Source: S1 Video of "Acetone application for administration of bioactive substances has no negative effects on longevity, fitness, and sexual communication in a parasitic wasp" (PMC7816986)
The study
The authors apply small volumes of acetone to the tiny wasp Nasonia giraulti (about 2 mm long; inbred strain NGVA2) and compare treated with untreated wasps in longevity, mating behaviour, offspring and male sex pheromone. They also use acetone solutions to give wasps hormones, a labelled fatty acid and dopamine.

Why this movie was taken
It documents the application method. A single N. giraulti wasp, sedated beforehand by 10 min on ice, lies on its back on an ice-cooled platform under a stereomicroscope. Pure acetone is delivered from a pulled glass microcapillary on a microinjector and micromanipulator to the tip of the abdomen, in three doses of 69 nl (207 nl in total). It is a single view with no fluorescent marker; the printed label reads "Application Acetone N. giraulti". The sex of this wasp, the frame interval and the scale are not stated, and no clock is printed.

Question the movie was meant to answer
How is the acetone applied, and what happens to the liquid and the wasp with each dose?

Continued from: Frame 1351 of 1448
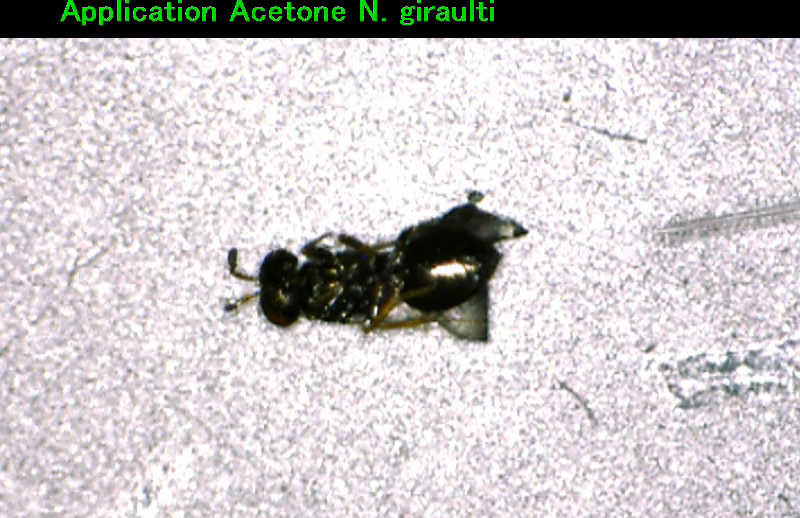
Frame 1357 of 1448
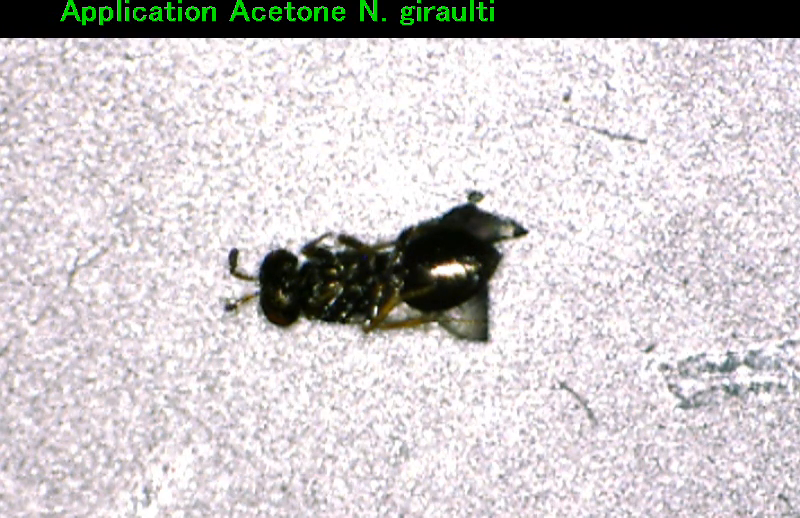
The wasp's antennal twitching continues as the capillary withdraws quickly out of view. Within these few frames the antenna that has been flicking in place makes another small flick, while the folded one hardly moves. The head, body and wings stay in place, and the abdomen keeps the broad reflection of dry cuticle. The animal is therefore active in its antennae but still held from coordinated movement, probably by the cold platform; the interval is too short to say more about recovery.

With the glass gone and no fresh film on the abdomen, dosing is very probably finished. Any remaining acetone would have to be hidden in the plate seams, under the wings or inside the body, none of which can be seen here. From now on, neither the glass nor a new dose can disturb the wasp, so continued twitching would be easier to attribute to its own nerves and muscles, though lingering solvent could still act as a stimulus.

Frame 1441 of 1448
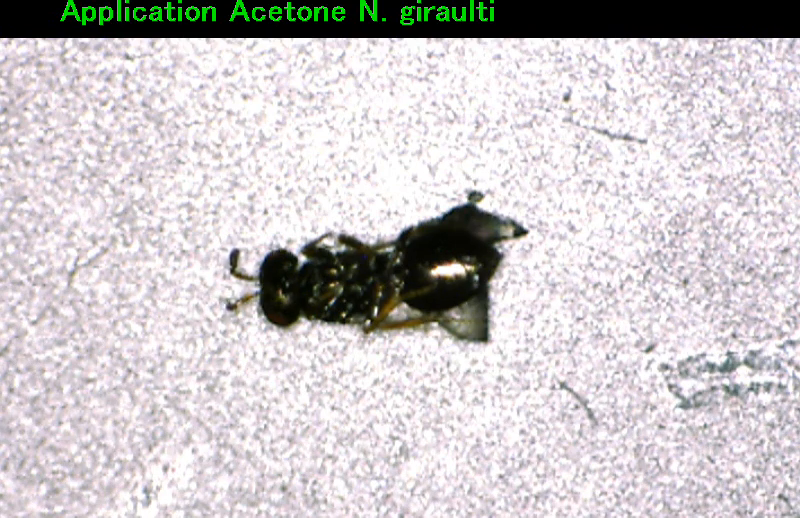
The wasp goes on twitching both antennae to the end, with the abdomen dry and the glass gone. Each antenna flicks about every 9 frames, somewhat faster than when the twitching began, while both clubs drift slowly inward toward the head. The middle leg on one side also makes small jerks. Because nothing now touches or wets the animal, this rhythm comes from its own muscles and probably from returning motor activity, which shows that the wasp is alive and that the cold block is lifting at least in part.

It has not become waking. The head, thorax and abdomen hold still, the hind leg stays raised without kicking, and the wasp does not groom or right itself, so platform cooling is probably still limiting it. Fine tremor can also follow solvent acting on nerves, and only an untreated chilled wasp could separate the two.

The abdomen's broad dry-cuticle reflection and both wings show no resolvable change, so there is no sign of late drying here. The movie therefore shows three brief wettings with drying between them and no violent reaction, followed by partial return of movement. Full recovery, uptake and later harm would need warming, a tracer and follow-up.

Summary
The wasp is held in cold sedation while acetone, which wets waxy cuticle and evaporates fast, repeatedly coats its abdomen. Times are frame numbers, as no clock is given.

The abdomen starts dry, with one broad reflection (1). The capillary arrives by 181 and turns the limp body slightly at 253-262. The first film spreads forward from the tip from about 310 and covers the abdomen by 328. The second does so from 568 to 595, with bands suddenly brightening at 598, and the third from 871 to 895. Each film dries from the thorax side toward the tip, and the front looks dry again by about 405, 715 and 1085.

The wasp shows no repeated kick, abdominal curl or righting. One leg leaves the wing abruptly at 316-319, probably pulled by liquid. One antenna extends and returns at 748-800, before the third dose. A hind leg and a middle leg shift slowly from 955 onward. Both antennae then twitch, one from 1093 and the other regularly from 1222, to the end. The body itself stays still.

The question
The movie answers this partly. It shows the route clearly: the capillary is brought to the abdominal tip (253), liquid wets the abdomen (310, 568, 871), the glass lets go (331, 635, 918) and dry cuticle's reflection returns (405, 715, 1085). Each film spreads forward without a visible pool on the platform, then recedes toward the tip. The first two doses dry over most of the abdomen before the next begins, though some liquid may stay at the tip.

The wasp gives no violent response, and its appendages regain movement during and after dosing. The movie cannot show the 69 nl volumes, the fraction evaporated or absorbed, full recovery, or later health.

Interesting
1. Each film lasts longer than the one before: about 100, 150 and 215 frames from first wetting to a dry front, with the tip always last. Seams and wings may retain more acetone each time, or the doses may differ. I am confident of the order, not the cause. Test it with measured doses, timed drying and a fluorescent tracer, comparing wings-on and wings-removed wasps.

2. Both antennae and a middle leg twitch rhythmically late on, at intervals that shorten from about 16 to 9 frames. This could be motor bursts as chill coma lifts, or solvent exciting nerves. I am confident of the twitching, not its cause. Compare dry-capillary, vapour-only and acetone-treated wasps at recorded temperatures, with muscle recordings if feasible.

3. As the first film spreads, a leg lying across a wing disappears from there within three frames (316 to 319), and that wing looks different from then on, even when dry (1 against 517 and 1441). Capillary forces probably pulled leg and wing in, although a single kick is possible. I am fairly sure of the change. Test with dry contact and high-speed imaging, then score wing position and fanning after recovery, since male Nasonia fan their wings in courtship.

